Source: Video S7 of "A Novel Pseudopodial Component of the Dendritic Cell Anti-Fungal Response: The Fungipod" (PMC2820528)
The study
The authors put yeast cell-wall particles (zymosan), live or fixed yeasts, or coated beads on cultured human immature dendritic cells grown from blood monocytes. They use light and electron microscopy to study how the cells respond on their surface and which receptors and cytoskeletal parts are involved.

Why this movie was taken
It is part of the tests of which cell-wall material the cells respond to. Here the cells were given purified chitin particles, about 5 µm across, instead of zymosan. The movie shows one protrusion from such a culture. It is live DIC (transmitted light, grey levels, no fluorescent marker), in a single panel. The printed clock runs from 0 to 66.23 s, about 0.27 s per frame if evenly spaced; playback is 10x real time. Scale bar (white, lower right) 10 µm. The particle, the cell body and the two ends of the protrusion are not labelled, and the particle may lie out of focus.

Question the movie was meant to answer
What do the shape and the interior of the protrusion look like, and does either change or move over about a minute, and if so where and in which direction?

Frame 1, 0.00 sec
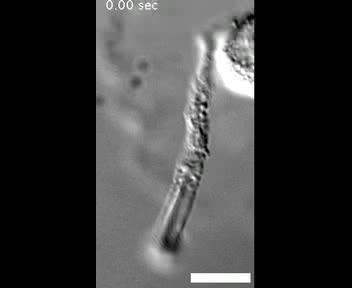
A human immature dendritic cell in this culture has an actin-rich cortex that it constantly remodels to ruffle, sample and engulf, guided by surface receptors that bind fungal sugars. In other work on dendritic cells and macrophages, C-type lectins such as the mannose receptor and Dectin-1 bind wall mannans and β-glucans. Chitin, a polymer of N-acetylglucosamine, tests whether another wall component can provoke a surface response, and the next minute tests whether the protrusion is static or moving.

At the start the protrusion is already long, roughly 35 µm by about 4 µm, far thicker than a filopodium. Its interior is not uniform. A narrow stretch beside the rounded, granular cell leads into a long middle packed with granules and oblique ridges, which could be vesicles, folded membrane or both. Beyond an abrupt boundary, the last 10 µm or so is smooth, with lengthwise lines that may be stacked membrane sheets or cytoskeletal bundles; DIC cannot tell these apart.

The far end blurs out of focus, so it probably rises or dips there, and no chitin particle can be identified. The rounded cell may be the parent or merely a neighbour. One frame cannot show growth, flow or direction.

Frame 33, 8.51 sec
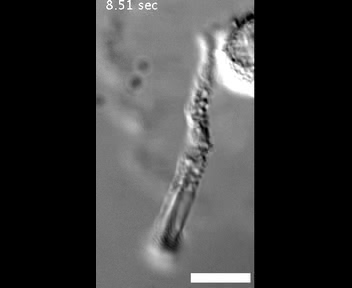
The protrusion is carrying its granular, ridged material along its length, toward the narrow end beside the rounded cell. A bright knot of folds and the granules near the smooth zone advance about 1.3-1.4 µm in 8.5 s, roughly 0.15-0.16 µm/s, and a small side spur ahead of them about 1 µm. Granules nearer the narrow end shift only about 0.7 µm, half as far as those at the rear, so material is probably bunching up or compacting along the way. The outline hardly changes and both ends stay put, which rules out wholesale drift.

The smooth zone keeps about the same length even as folds leave its border, and fresh texture appears behind them. The simplest guess is that smooth membrane is crumpling into ridges at this border. Actin flow, perhaps with myosin contraction, could drive it; vesicle transport alone fits less well because the spur on the surface moves too. In filopodia of other cells, surface beads coupled to actin travel toward the cell body at about 0.15 µm/s [PMC8960877], so the speed suits actin flow. This would be retrograde flow only if the narrow end joins the parent cell, which is still unproven.

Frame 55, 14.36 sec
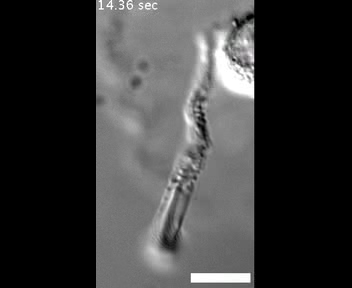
Transport along the protrusion slows, most strongly toward the narrow end, while the shaft swings sideways. Granules and folds near the smooth zone still advance 0.6-0.7 µm in 5.9 s, about 0.1-0.12 µm/s, the spur only about 0.35 µm, and the middle of the shaft ahead of it not at all along its length. The middle instead moves about half a micrometre sideways, away from the rounded cell, as the whole shaft pivots about its almost fixed far end. Material arriving from behind is therefore probably meeting resistance ahead, and the shaft yields sideways.

The side spur splits into two fine prongs that trail toward the far end, as expected if it is a fold being dragged along the surface. New granules and short folds appear just behind the crumpled border, some along the edge of the smooth zone. This supports the idea that smooth membrane is being converted into ridges there, now slightly faster than folds move away.

Meanwhile the middle grows more sinuous, its ridges packing into closely spaced oblique bands, while the narrow stretch beside the rounded cell loses much of its texture. Cortical actomyosin contraction, compressing or twisting the shaft, could probably do this; the narrow stretch may also be stretching or tilting out of focus. No visible texture passes into the rounded cell, so the parent remains unproven.

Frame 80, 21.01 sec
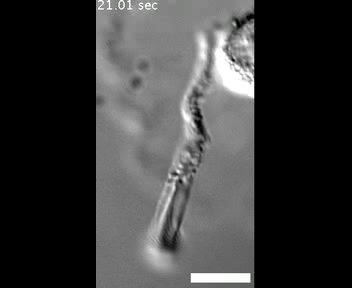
The protrusion resumes transport toward the narrow end, and its smooth zone lengthens. The crumpled border moves about 0.9-1 µm away from the nearly fixed, blurred far end, at roughly 0.15 µm/s, and the small granules along the smooth zone's edge clear with it. The previous note's idea that smooth membrane turns into ridges faster than they leave therefore does not hold here. Smooth membrane is probably being stretched, or supplied from the far end, behind a moving crumpled region.

Ahead of the border, the spur advances about 0.9 µm but the bend beyond it only about 0.5 µm, so the granular part is still shortening, mostly between the spur and the bend. The bend bows outward by about another half micrometre and its oblique ridges stay packed, as expected if moving cortex meets resistance.

Granular texture also reappears in the narrow stretch beside the rounded cell, suggesting that material is entering it, although a tilt back into focus could contribute. Actomyosin-driven cortical flow remains a good guess, but nothing visibly enters that cell.

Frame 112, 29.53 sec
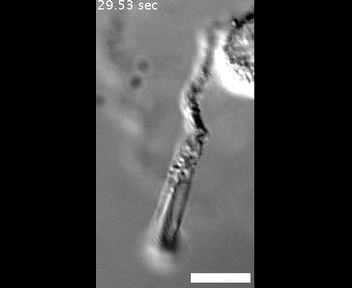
The protrusion keeps moving material toward its narrow end, and each part moves more slowly than the one behind it. The dark granules and folds at the smooth zone's border advance about 1.2 µm in 8.5 s, roughly 0.14 µm/s, the spur at the kink about 1 µm and the bend beyond it about 0.7 µm. The crumpled half is therefore still shortening slightly behind the spur, and the segment from spur to bend shortens as well. Compression is probably spread along the shaft rather than held at one fixed obstacle, because kink and bend both travel.

The border of the smooth zone becomes uneven. Its clear central strip keeps lengthening as a fine transverse line at its end moves off with the granules, about 1.3 µm, while along one flank small folds and a bright bead appear behind that line. This revives the idea that smooth membrane is folded into ridges at this border, at least along that flank. Because the smooth zone persists while losing material, the far end probably resupplies it, though stretching is possible.

Texture in the narrow stretch is darker and reaches farther along it, as expected if material is entering. Contractile cortical flow still fits, but no motor is visible.

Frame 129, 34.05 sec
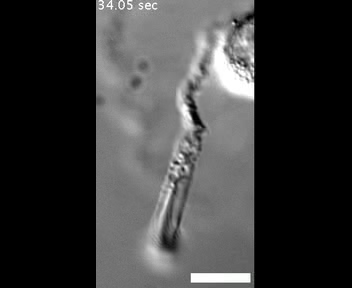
The protrusion keeps moving material toward its narrow end, but part of the push now goes into sideways buckling. The granules near the smooth zone advance about 0.7 µm in 4.5 s, roughly 0.15 µm/s, and the spur at the kink about 0.6 µm. Ahead of the kink, the bend advances only about 0.4 µm but bows outward by about 0.6 µm, taking some of the narrow stretch with it. This supports the earlier idea of compression along the shaft: it probably yields where incoming cortex meets resistance.

At the smooth zone's border, the fine transverse line becomes an arched fold and travels with the granules, perhaps slightly faster. Small folds trail behind it along one edge, so the border is uneven. This fits membrane folding as it joins the moving region, although DIC cannot show whether the fold is membrane or cytoskeleton.

Both ends stay put and nothing visibly enters the rounded cell. Contractile cortical flow remains a guess.

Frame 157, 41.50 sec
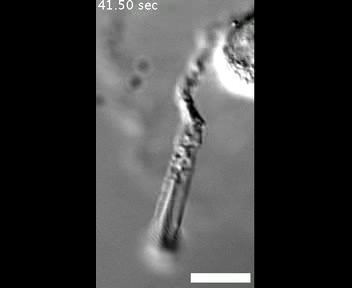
The protrusion keeps transporting material toward its narrow end, slightly faster than before. Paired granules and the arched fold advance about 1.2-1.3 µm in 7.5 s, roughly 0.16-0.17 µm/s. The spur follows by just over 1 µm, so there is only a little new compression between them, while the bend ahead advances about 0.7 µm. The kink therefore travels with the material rather than marking a fixed obstacle.

Behind the spur, the surface sharpens into a straight-edged shoulder ending in a small step. Tiny granules just below the step disappear, leaving a smoother flank, probably because they merge into the shoulder or turn out of view. This suggests that surface and interior are mechanically coupled, as expected for flowing cortex with attached membrane.

Ahead of the kink, the narrow stretch becomes more clearly zigzag, consistent with continuing buckling or twisting. Folds still trail into the smooth zone along one flank, and a darker fold forms on its central line, while the far end stays put, so resupply or stretching remains necessary. Nothing visibly enters the rounded cell.

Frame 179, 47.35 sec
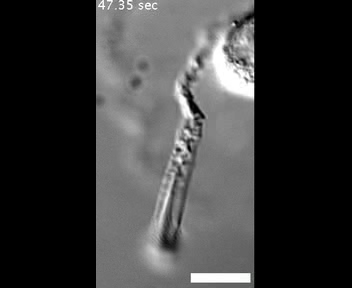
The protrusion moves its material toward the narrow end at its fastest pace so far, and compaction continues along the shaft. Granules in the crumpled half and the small step on the shoulder advance about 1-1.1 µm in 5.9 s, roughly 0.18 µm/s. The spur advances only about 0.85 µm. The shoulder behind it gains fine cross-folds, as expected if surface and underlying cortex are pushed into a slower region ahead.

The bend ahead of the spur also advances, by about 0.6 µm at 0.1 µm/s, and hardly moves sideways. The segment between spur and bend therefore shortens slightly, but the bend is not a fixed obstacle. Resistance probably lies farther along the narrow stretch, with each part of the shaft slower than the one behind.

One of the paired granules fades while its partner remains distinct. It could have flattened, merged or left the focal plane, so vesicle fusion cannot be inferred.

Small folds still trail along one flank of the smooth zone, whose far end stays fixed. Nothing visibly enters the rounded cell, and contractile cortical flow remains a guess.

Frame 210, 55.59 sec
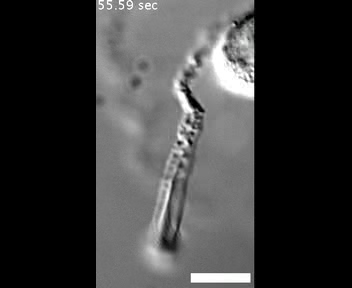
The protrusion keeps carrying its cortex and contents toward the narrow end, somewhat more slowly. The dark granules advance about 1.1 µm in 8.2 s, roughly 0.13 µm/s, and the spur ahead of them about 0.9 µm, so the shoulder between them still shortens a little. The bend advances about 0.6 µm, near 0.07 µm/s, and bows outward by about 0.3 µm; the segment between spur and bend is thus taking up most of the compression. Resistance is probably spread along the narrow stretch, whose zigzag tightens, rather than fixed at the bend.

Behind the moving granules, small cross-folds now form a beaded strip along one flank, ending at a slight step in the outline, and a few folds sit on the central line, while the other flank stays smooth. If these are membrane folds, conversion at the border is uneven across the shaft. The blurred far end stays put, so resupply or stretching is still needed, and nothing visibly enters the rounded cell.

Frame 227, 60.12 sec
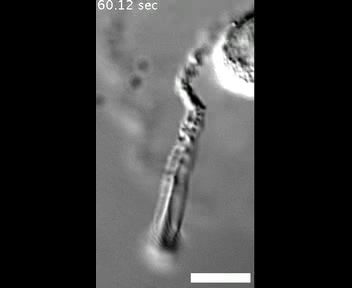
The protrusion keeps moving its cortex and contents toward the narrow end at an almost unchanged pace. The granules of the crumpled half advance about 0.7 µm and the spur about 0.6 µm in 4.5 s, roughly 0.13-0.15 µm/s, with their pattern largely preserved, so this half is carried nearly as one piece.

Strain now seems to fall mainly ahead of the spur. The bend advances only about 0.4 µm, so the segment between spur and bend shortens slightly and its dark edge becomes lumpier. The shaft also swings back toward the rounded cell by 0.2-0.3 µm, so the outward bowing in the last note did not continue; incoming material is probably folding into this segment instead.

At the smooth zone's border, the step on the beaded flank moves along with the granules, and a small dark spot becomes distinct on the central lengthwise line behind them. If that is a new fold, crumpling continues at the centre as well as along the flank, though a granule coming into focus would look the same. The far end stays put, and nothing visibly enters the rounded cell.

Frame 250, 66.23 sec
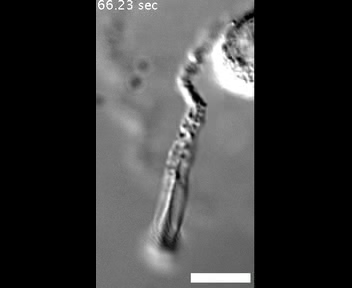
The protrusion is still carrying its material toward the narrow end, but transport slows to its lowest pace since the pause near 12 s. The granules advance about 0.6 µm and the spur about 0.55 µm in 6.1 s, roughly 0.09-0.1 µm/s. The bend follows by almost as much, about 0.45 µm, without bowing outward, so little new compaction occurs between spur and bend.

The dark spot on the central line of the smooth zone advances farther, about 0.85 µm, and enlarges, while the beads on the flank keep pace with it. The newest folds are therefore catching up with the slowing granules, so compaction now falls at the rear of the crumpled part. A fine oblique line also runs from the spot toward the unbeaded flank. A focus change alone is unlikely, and new folds probably form across the smooth zone, not just along one flank.

Over the whole minute the spur moved about 8 µm and the granules behind it about 9-10 µm, in one direction but unevenly, while both ends stayed nearly in place. Actomyosin-driven cortical flow, with resupply or stretching from the far end, remains the best guess. Calling it retrograde still requires an identified parent cell, and nothing visibly enters the rounded one.

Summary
A dendritic cell's protrusion probably works here as a conveyor: its cortex, with attached membrane and granules, slides along its length. Actomyosin-driven flow is my guess; no motor is visible. At 0 s the shaft has a narrow stretch beside a rounded cell, a granular, ridged middle and a smooth zone ending at a blurred far end. Throughout the minute, surface and contents move toward the narrow end. Granules near the smooth zone travel at 0.10-0.18 µm/s, with a partial slowdown at 9-14 s, a peak at 42-47 s and another slowdown after 62 s.

Speed falls along the shaft: in total the rear granules travel about 9-10 µm, the spur about 8 µm and the bend about 5 µm, so material compacts on its way. The smooth zone's border shifts only 2-3 µm. The ridged region behind the spur therefore lengthens from about 7 to 12-13 µm, as new folds appear at the border. Ahead of the spur, the shaft shortens into a zigzag, as expected under compression. The shaft also pivots about 1 µm sideways, mostly between 8 and 34 s, while the far end stays within about half a micrometre.

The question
Partly answered. The protrusion is thick, about 4 µm wide, with a ridged, granular part and a smooth, lengthwise-lined part (0 s). Both shape and interior change. Spur, folds and granules move together toward the narrow end (compare 0, 21, 34, 55.6 and 66 s), new folds form at the smooth zone's border (most clearly 29-66 s), and the shaft beyond the spur bends and kinks (from about 10 s on).

DIC cannot distinguish folded membrane, vesicles and cytoskeletal bundles. In the study's zymosan movie, S4, kinks in a similarly thick protrusion travel at about 0.12-0.15 µm/s away from a stationary granular body at one end, and its caption calls this apparent rearward flow in the distal part. The match in speed suggests the same process here, with the smooth, blurred end distal, but that remains an inference: the parent cell is not identified and nothing visibly enters the rounded cell. No chitin particle is visible, so this movie alone cannot show that chitin triggered the protrusion.

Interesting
1. The smooth zone persists, even lengthening from roughly 10 to 12 µm, while material leaves it. New cortex or membrane may be added at the far end, or existing membrane stretched. The persistence is clear; the source is uncertain. Photobleached stripes of labelled actin and membrane would separate addition from stretching.

2. Oblique ridges give way to a zigzag ahead of the spur. The shaft may be twisting as well as buckling. In the much thinner filopodia of other cells, the actin shaft twists and buckles helically while flowing toward the cell at about 0.15 µm/s [PMC8960877]. I am confident of the bending, but twist is a guess because DIC shows one focal plane. Fast three-dimensional imaging of labelled membrane, with and without myosin inhibition, would test it.

3. In every interval the granules at the rear move faster than the spur, and the spur faster than the bend. Surface and interior may be mechanically coupled and pushed against resistance or adhesion along the narrow stretch. I am confident of the speed gradient, moderately sure of coupling and less of its cause. Surface-bound beads tracked alongside labelled vesicles and actin, under actin inhibitors or altered adhesion, would test it.

